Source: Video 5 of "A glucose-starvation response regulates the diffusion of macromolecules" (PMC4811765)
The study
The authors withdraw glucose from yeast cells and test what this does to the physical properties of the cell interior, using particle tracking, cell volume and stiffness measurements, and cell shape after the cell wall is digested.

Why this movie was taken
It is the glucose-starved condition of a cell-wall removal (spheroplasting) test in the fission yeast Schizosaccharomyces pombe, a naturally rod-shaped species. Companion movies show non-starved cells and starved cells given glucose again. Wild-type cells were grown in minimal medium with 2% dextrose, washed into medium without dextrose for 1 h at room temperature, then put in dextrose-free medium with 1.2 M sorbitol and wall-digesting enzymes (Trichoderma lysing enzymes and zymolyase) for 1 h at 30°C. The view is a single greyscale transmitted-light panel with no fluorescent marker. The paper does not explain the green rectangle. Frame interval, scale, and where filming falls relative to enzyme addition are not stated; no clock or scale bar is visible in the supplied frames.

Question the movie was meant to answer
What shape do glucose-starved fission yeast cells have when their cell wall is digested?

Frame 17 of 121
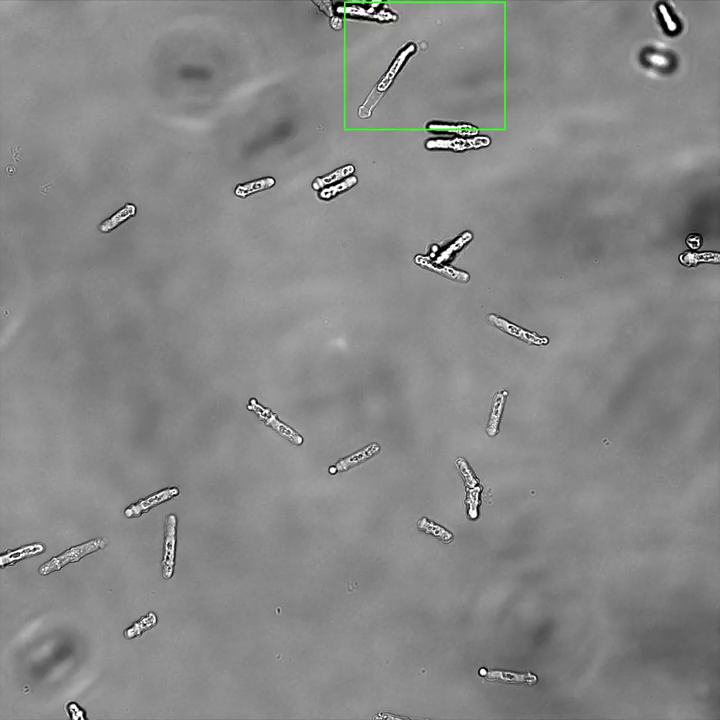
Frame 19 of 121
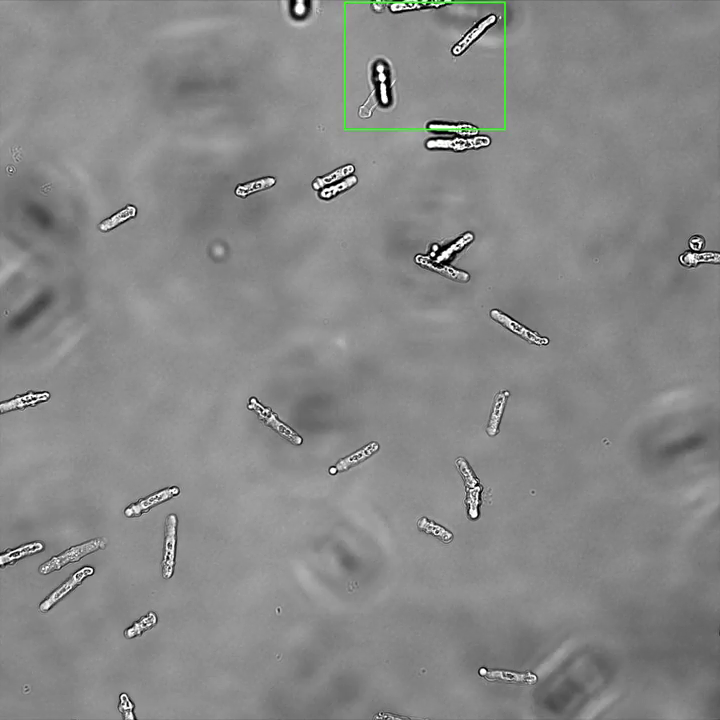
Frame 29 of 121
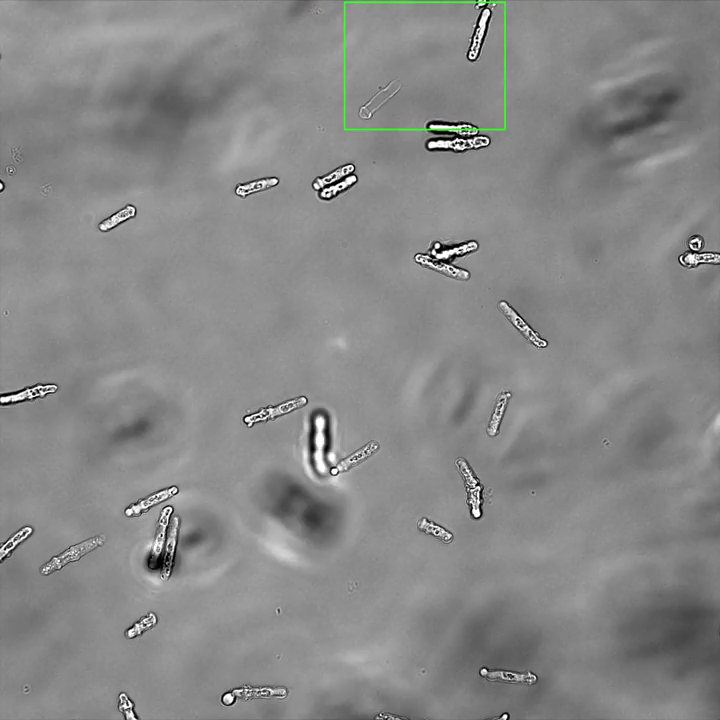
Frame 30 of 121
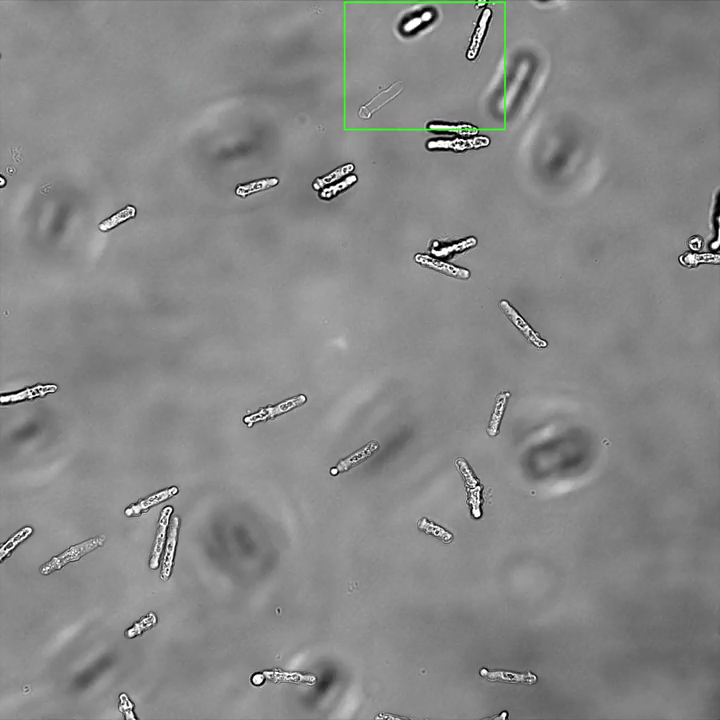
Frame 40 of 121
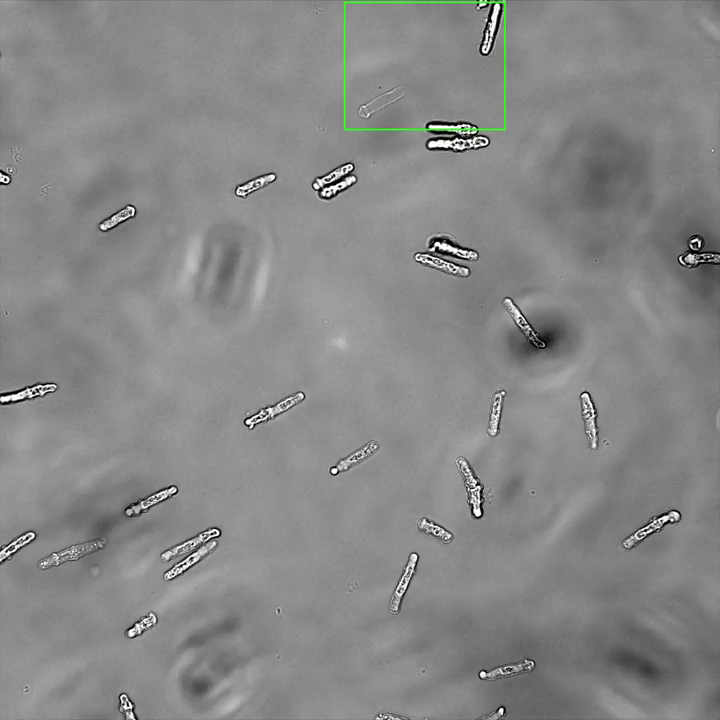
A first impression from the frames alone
A whole protoplast slides out of one end of its wall and stays a rod. Seen: a small bleb leads at the upper tip, the rear retracts from the old end, and the body creeps, then moves fast. It clears a full-length tube by frames 18-19 at nearly its original length and width. A probably identical rod stays straight until it leaves near frame 41. Established: a fluid protoplast under membrane tension should round up. Inference: the starved interior resists that tension. The driver of exit is unknown (residual pressure, wall recoil or loss of membrane-wall adhesion), and exit in one piece requires clean separation of membrane from the side wall.

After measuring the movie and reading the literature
Starved yeast slides from its wall, stays rod-shaped
As enzymes digest its wall, one sugar-starved fission yeast cell slides out whole through one end, leaves an empty tube and stays a rod for as long as it is watched; other starved cells in the same movie carry small round beads or balls, and a later paper already describes such sliding for long-starved cells.

What cannot be shown comes first. Nothing in this movie stains wall or membrane, so whether the freed rod is completely bare, and why it stays a rod, are untested. The exit is one event, and the only starved fission yeast movie is this one.

That event is plain. A narrow protrusion and a small vesicle appear at the boxed cell's upper tip in frames 12-13. The rear lifts from the closed end of its wall in 13-15. By 18 the body is clear, leaving a pale tube that persists. Length is 57 px before and 57.6-59.5 px after; mean width 13.4-14.2 px before and 12.8-13.3 px after. The rod is followed to frame 40, with a small risk of confusion in 20-21. The image is stable and settled neighbours do not move. The tube is about 85% of cell length.

Fed cells also open at an end and leave tubes, but spheres come out. In the glucose-return movie, boxed starved rods contract into spheres. A rough classifier gives 0 round and 21 rod objects for starved, 14 and 5 for fed, and 7 and 7 for glucose returned at the last frame, but it misses some visible objects.

Evidence also goes against a simple rigid interior. At least five other starved cells carry a bead or ball at or beside one end. Two such beads persist on settled rods to the end without drawing in the rest of the cell. Only 1 tube is seen among roughly 30 settled rods, so most rods here have not visibly left their wall and cannot count as bare rods.

A slowly relaxing, solid-like interior, helped by dehydration in sorbitol, remains the best explanation (about 70%). A residual inner wall layer is the main rival. Protrusion and rear withdrawal begin before a passing clump arrives, so flow alone probably did not start the exit; its driver is unknown.

The source paper already reports rod-shaped starved protoplasts and stiffening, and boxes this cell, but its figure shows only end points. A 2019 study reports that long-starved fission yeast slip out of their wall shells as solid cylinders while growing cells squeeze out and round; its acute glucose-starved protoplasts were mostly round within 3 h, and it credits dehydration. What is left as new is one measured example after acute starvation: real, well seen, and essentially known.

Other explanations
1. A thin inner wall layer stays on the freed rod. For: no stain; paper's water-lysis check was on populations. Against: the sheath keeps outline and closed end, and comparable starved rods round after glucose, though continued wall digestion could also allow that. About 18%.
2. Dead or fixed-like cell: no viability marker; comparable rods respond to glucose. About 7%.
3. Track swap in frames 19-21: about 5%; the rod is already outside or nearly so in 17-18.
4. Flow pulled it out (concerns the driver, not the shape). For: clump passes in 16-20, fast last step. Against: protrusion and rear withdrawal start in 12-15, neighbours still. May help the last step.
5. Rounding merely slow: compatible with the main reading; PMC6857596 reports most acutely glucose-starved protoplasts spherical within 3 h.

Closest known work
PMC6857596 (2019; passages opened): nearest. Same: S. pombe, live imaging, growing cells squeeze through a small opening and round, starved cells 'slipped out of their cell wall shells as solid cylinders'. Differs: that sentence concerns cells starved for days. It also repeats acute glucose starvation: protoplasts cylindrical at first, most spherical within 3 h; attributes the acute effect to dehydration. Left as new: only one directly seen acute-starvation exit with measured size.
PMC4850707 (2016; passages opened): S. pombe wall removal under drug energy depletion or low pH; PMC6857596 says these kept cylindrical shape. Whole-rod exit not seen in passages read.
PMC3892166 (passages opened): pck2 mutant flows out through a wall hole; fluid extrusion.
PMC10274794 (passages opened): protoplasts identified by spherical shape; control expectation.
PMC3240611 (abstract only): round spheroplasts.

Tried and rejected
Searched for further empty tubes in the starved movie: one only. Searched sampled fed and glucose-return frames for whole-rod exits: none. Tested for round starved material: found in at least 5 cells, against a simple rigid reading. Counted round and rod objects with a rough classifier: direction agrees, but it misses visible objects, so it is not used as a rate. Extending the track beyond frame 41 failed. Drift and repeated frames rejected. Loose segmentation was halo-inflated, replaced by a check.

